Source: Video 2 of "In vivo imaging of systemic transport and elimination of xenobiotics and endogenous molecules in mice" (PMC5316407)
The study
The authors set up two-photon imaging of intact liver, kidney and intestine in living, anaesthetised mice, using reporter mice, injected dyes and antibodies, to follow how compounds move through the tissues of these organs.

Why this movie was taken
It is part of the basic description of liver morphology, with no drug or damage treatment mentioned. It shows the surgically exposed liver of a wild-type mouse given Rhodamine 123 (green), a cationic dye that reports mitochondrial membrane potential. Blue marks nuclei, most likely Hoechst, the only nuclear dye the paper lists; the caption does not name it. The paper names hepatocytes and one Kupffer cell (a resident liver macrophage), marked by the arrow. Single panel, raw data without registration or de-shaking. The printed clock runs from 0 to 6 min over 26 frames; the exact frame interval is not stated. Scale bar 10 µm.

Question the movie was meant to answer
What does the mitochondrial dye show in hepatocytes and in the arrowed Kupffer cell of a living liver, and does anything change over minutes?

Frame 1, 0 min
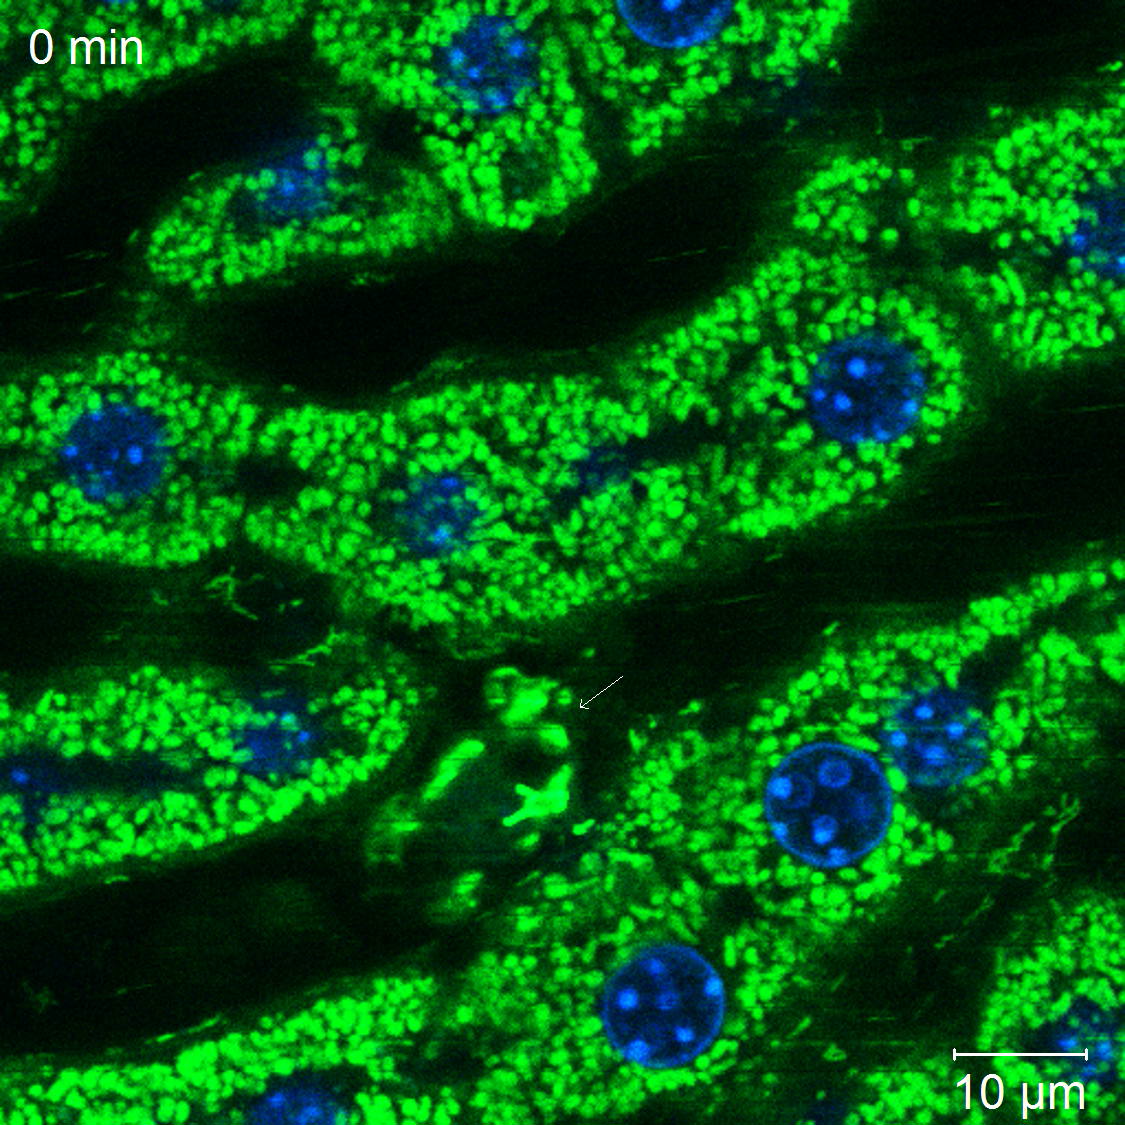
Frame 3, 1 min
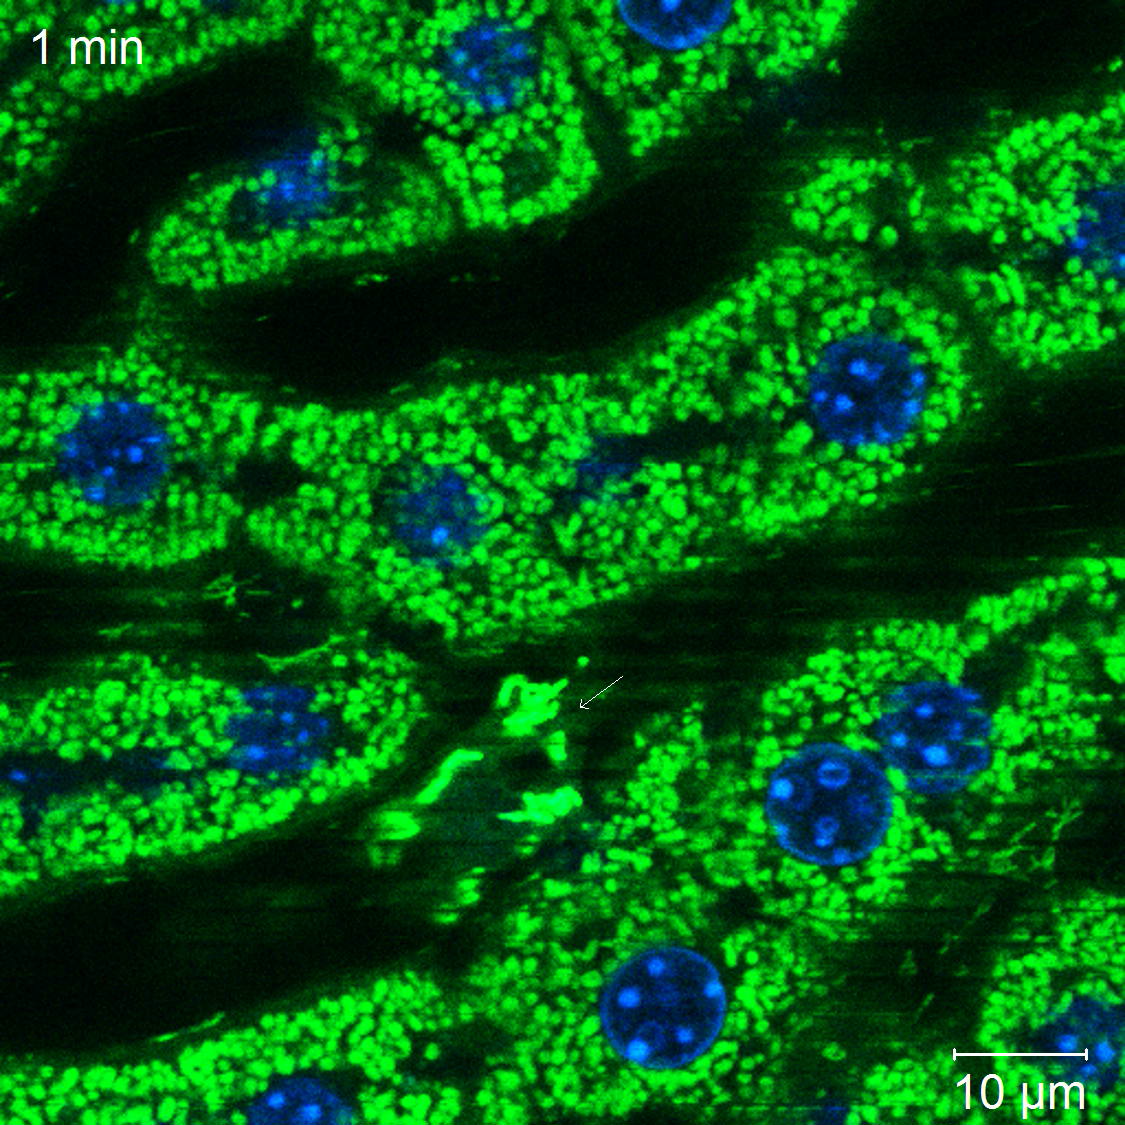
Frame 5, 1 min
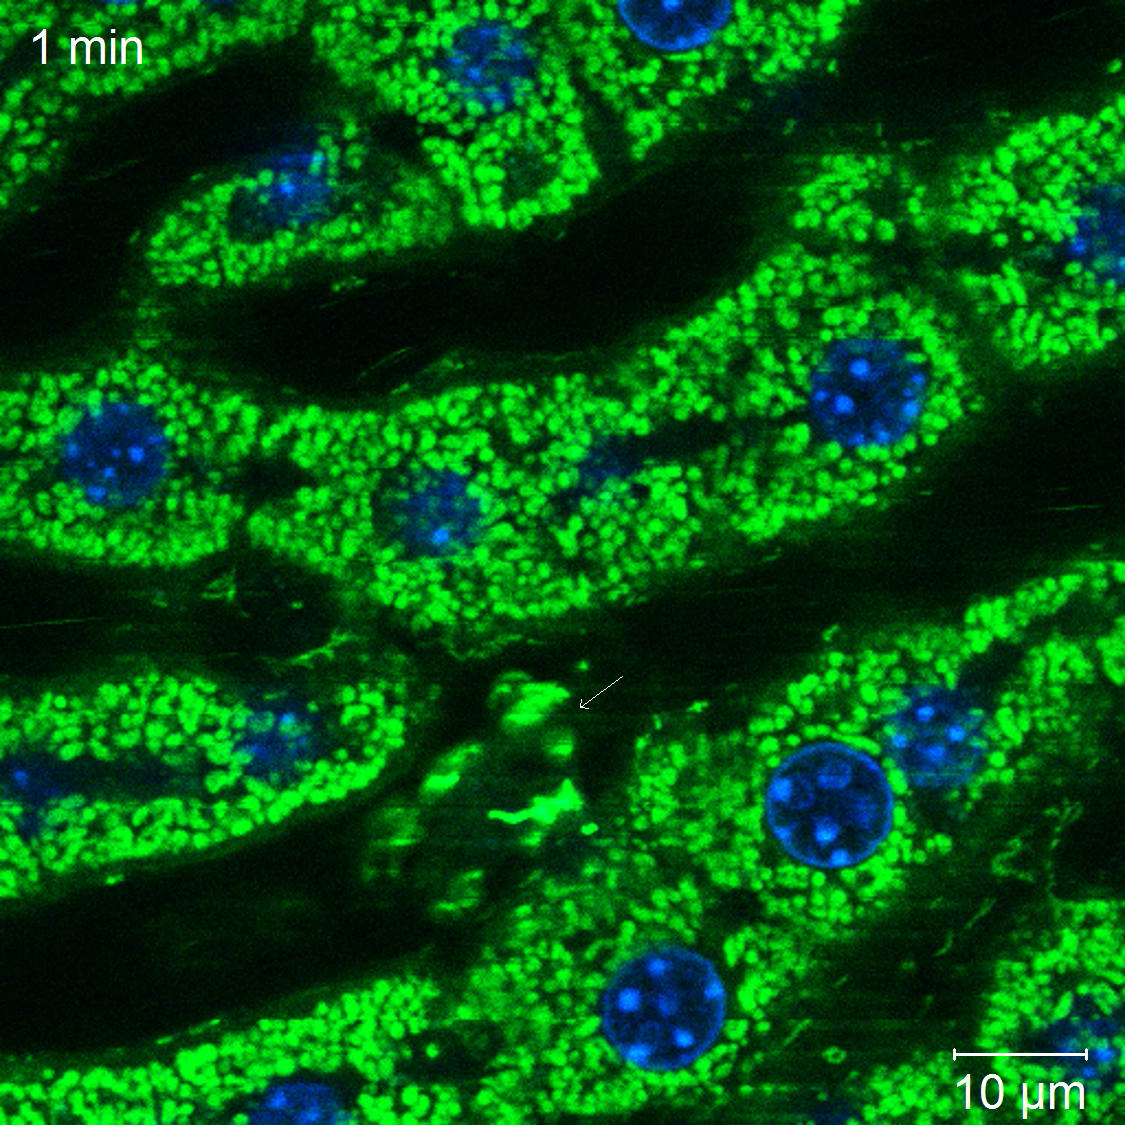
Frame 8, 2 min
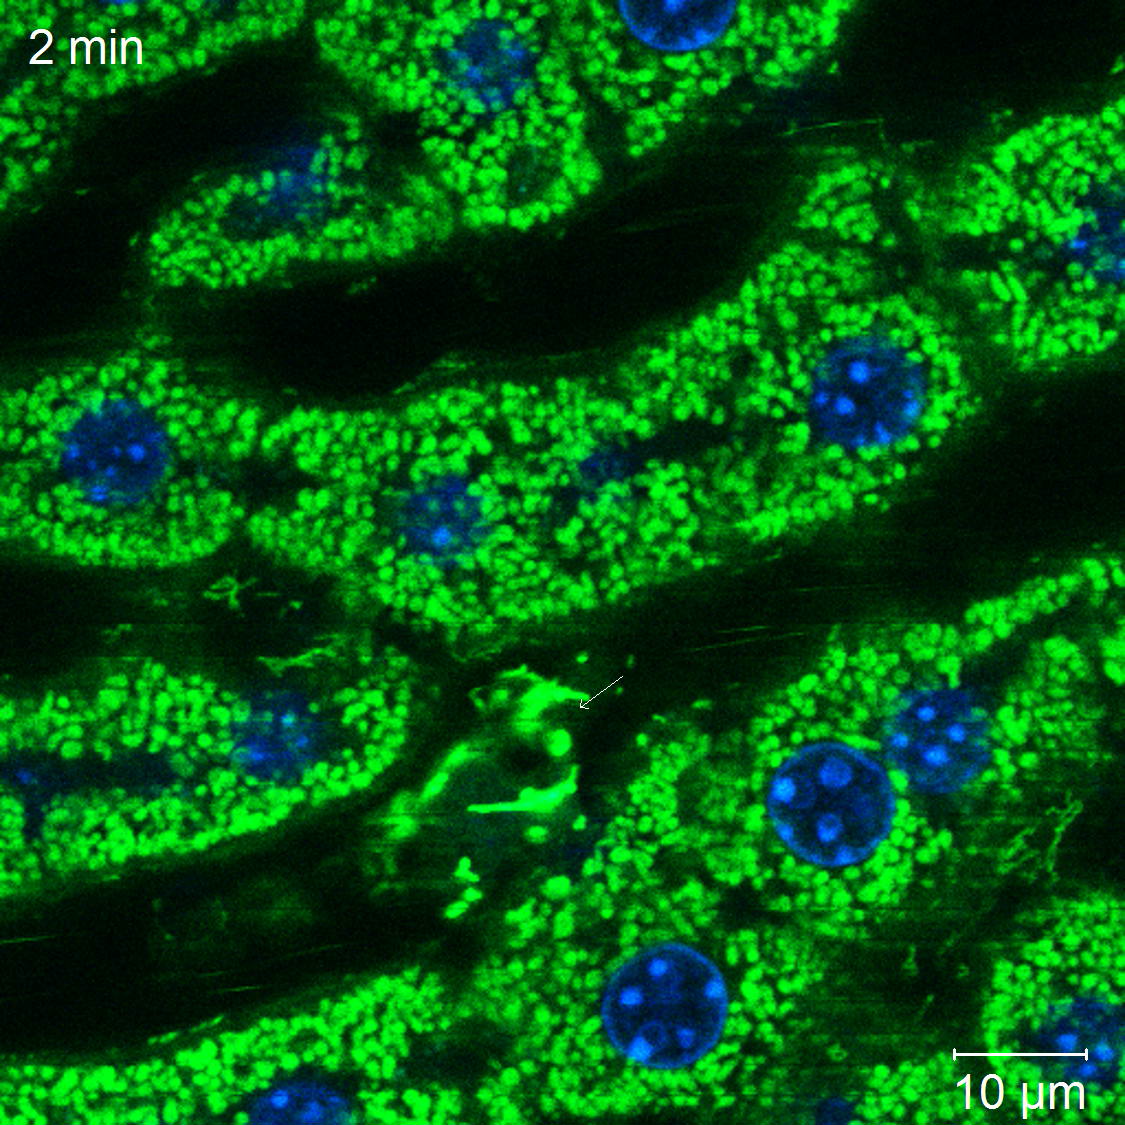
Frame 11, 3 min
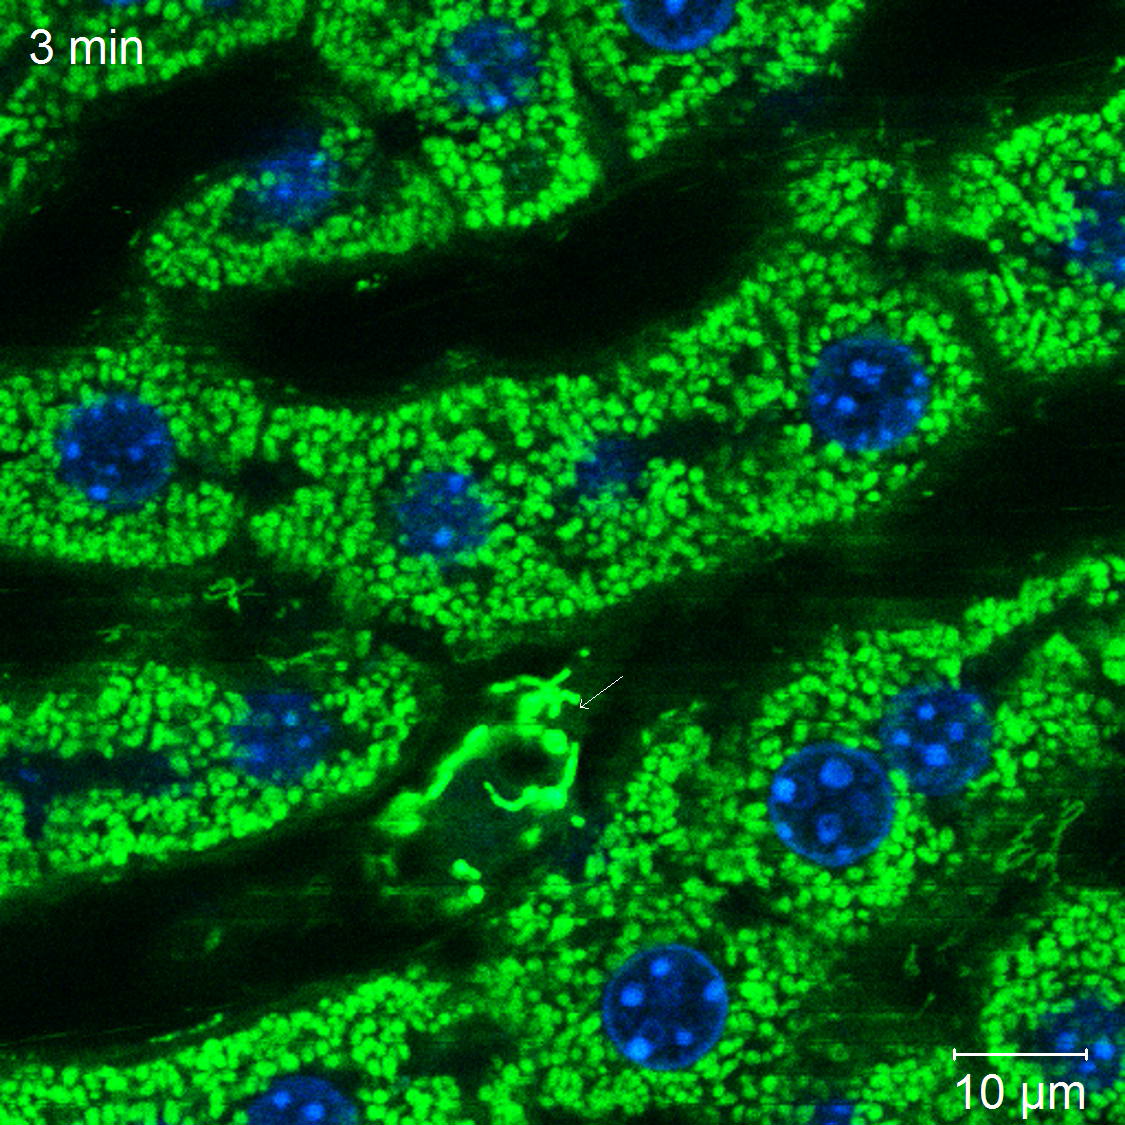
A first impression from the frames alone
A lone mitochondrial body on the sinusoid side appears to gain a link to the main array and then stay behind as a longer rod. Seen: a dot under about 1 µm lies alone next to the sinusoid from the first frame. A strand from the upper bundle grows toward it (frames 11-13) and is continuous with it in frames 14-20. The link thins in frame 21. From frame 22 to the end, a separate, often two-part rod of about 2-3 µm remains where the dot was. The outer end stays within about 1 µm of the same place throughout. Known: Kupffer cells extend processes into sinusoids, and mitochondria can fuse and divide within minutes. Inference: the dot may sit in an anchored process that gained mitochondrial material by a connect-then-separate sequence, perhaps to supply a sampling or adhesion site. A depth shift could create or break the apparent link, but the longer remnant persists over five scans.

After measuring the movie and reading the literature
Mitochondrial strand reaches outlying dot, then breaks off
In one liver macrophage in a living mouse, a mitochondrial strand appeared to grow out to a lone mitochondrial dot, stay in line with it for under two minutes, then part on its inner side, leaving a piece three to four times the dot's area at the cell's edge.

Kupffer cells sit in the liver sinusoid with a branched mitochondrial array unlike the granular mitochondria of hepatocytes. The limits come first. This is one event in one cell, in a single optical plane. Z-stacks, a membrane marker and matrix photoactivation, which the claim needs, are not available, and the focus control is mixed.

What is seen matches the first reader. In frames 1-11 a lone body, 1.2-1.7 µm long with blur, lies beyond the upper bundle; the signal between them is at most 21% of its peak in 11 of 11 frames. A finger of the bundle advances from about frame 10. In 7 of 7 frames 14-20 the weakest point of the connection holds 45-94% of the peak. It falls to 27% and 22% in frames 21-22 and 11-13% in 4 of 4 frames after that. The body left behind is 3.1-3.4 µm long with about 3.9 times the dot's signal, bundle excluded, while the tissue dims by about 9%. The tip stays within 1.05 µm of its mean.

Could this be focus? An index from hepatocytes alone tracks Kupffer brightness (r = -0.90). With a quadratic time trend removed it does not clearly separate linked from unlinked frames (p = 0.11); with a linear one it does (r = -0.60, p = 0.003), as do some components from nearby plates. Direct matching helps at the transitions: linked frame 14 resembles unlinked frame 11 more than other linked frames, and 19 resembles 23. Frames 18 and 20 do not have such a match. The selective loss of the inner neck while the outer piece stays bright favours real parting, but slow tilt keeps about 27%.

Whether strand and dot fused or only met is unresolved: a notch separates them in 3 of 7 linked frames and throughout frames 22-26, but 4 of 7 are smooth. A second lone dot joined the array too and stayed attached: 2 of 2 dots joined, 1 of 2 parted. Haze in the gap gives weak support for a process already there (10 of 11 frames, contaminated control). Fission machinery, motor, cause and the proposed feeding of a sampling or adhesion site are untested.

The source paper uses this video for morphology only; Figs 2 and 3 and the legends show nothing of this kind. The nearest paper opened, PMC10998583, describes tubules that extend and disconnect in cultured lines, excluding those that reached another mitochondrion. What remains new is a possible in vivo Kupffer example with the order reach, then part. Two other movies, sampled, could not test it. My literature search covered open-access titles and abstracts only.

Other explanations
1. Slow tilt or z-movement of the process shows and hides an already existing tubule: about 27%. For: single plane, mobile cell, linearly detrended focus component correlates with link (r = -0.60, p = 0.003), some nearby-plate components do too, and dot brightness fluctuates. Against: tip advance over frames 10-14, inner neck lost while the distal piece stays bright, unlinked frame 11 nearly identical in section to linked 14 (0.912).
2. Contact of several short mitochondria in line, with no single tubule severed: about 10%. For: notches, two-part remnant, frame 13 shows separate beads. Against: smooth strand in frames 14 and 20.
3. Outer body belongs to an endothelial or blood cell: within the remaining few per cent, not excluded because no membrane marker. Against: strand aligned with the dot, which stays near one place throughout 26 frames beside flowing blood.
4. Bleaching, drift or saturation: under 3%. Drift about 2.6 px or less and dimming of opposite sign; clipping affects peaks, not the dark gap.
Supply of a sampling or adhesion site is a functional guess with no test here.

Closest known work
Nearest: PMC10998583 (opened), tail-autotomy fission: a tubule protrudes from a mitochondrion and disconnects at the neck or within the tubule; 6-14% of natural fission in five cultured lines. Same: tubule, break, distal fragment. Different: cultured non-macrophage lines; tubules that reached and fused with another mitochondrion were excluded. Left as new: one Kupffer cell, in vivo, with the order reach then part.
PMC7478960 (opened passages): KIF5B-driven dynamic tubulation and later fusion in cultured cells; cites transient tubular connections in muscle and heart. No Kupffer or intravital case in the passages read.
PMC9525399 (opened passages): same platform and rhodamine 123; Kupffer protrusions motile over a static body; no mitochondrial remodelling in the passages read.
PMC5056443 (search result only): cycles of fission and refusion in cultured cells.
PMC3950152 (search result only): intravital rhodamine 123 in mouse liver, mitochondrial polarization after ethanol.

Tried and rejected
Claim that the link is independent of focus: withdrawn, since it depends on how the time trend is removed. Claim that docking fits better than fusion: withdrawn, since the joint is smooth in 4 of 7 linked frames. Nuclear area as focus index: touching nuclei merge. Dark hole in the cell as z index: no trend. Fixed-box haze: mirror box also raised; perpendicular profile contaminated on one side. Fixed-window signal included bundle edge; replaced by the outer body alone. Searches for mitochondrial dynamics in Kupffer cells or macrophage protrusions gave no matching report.

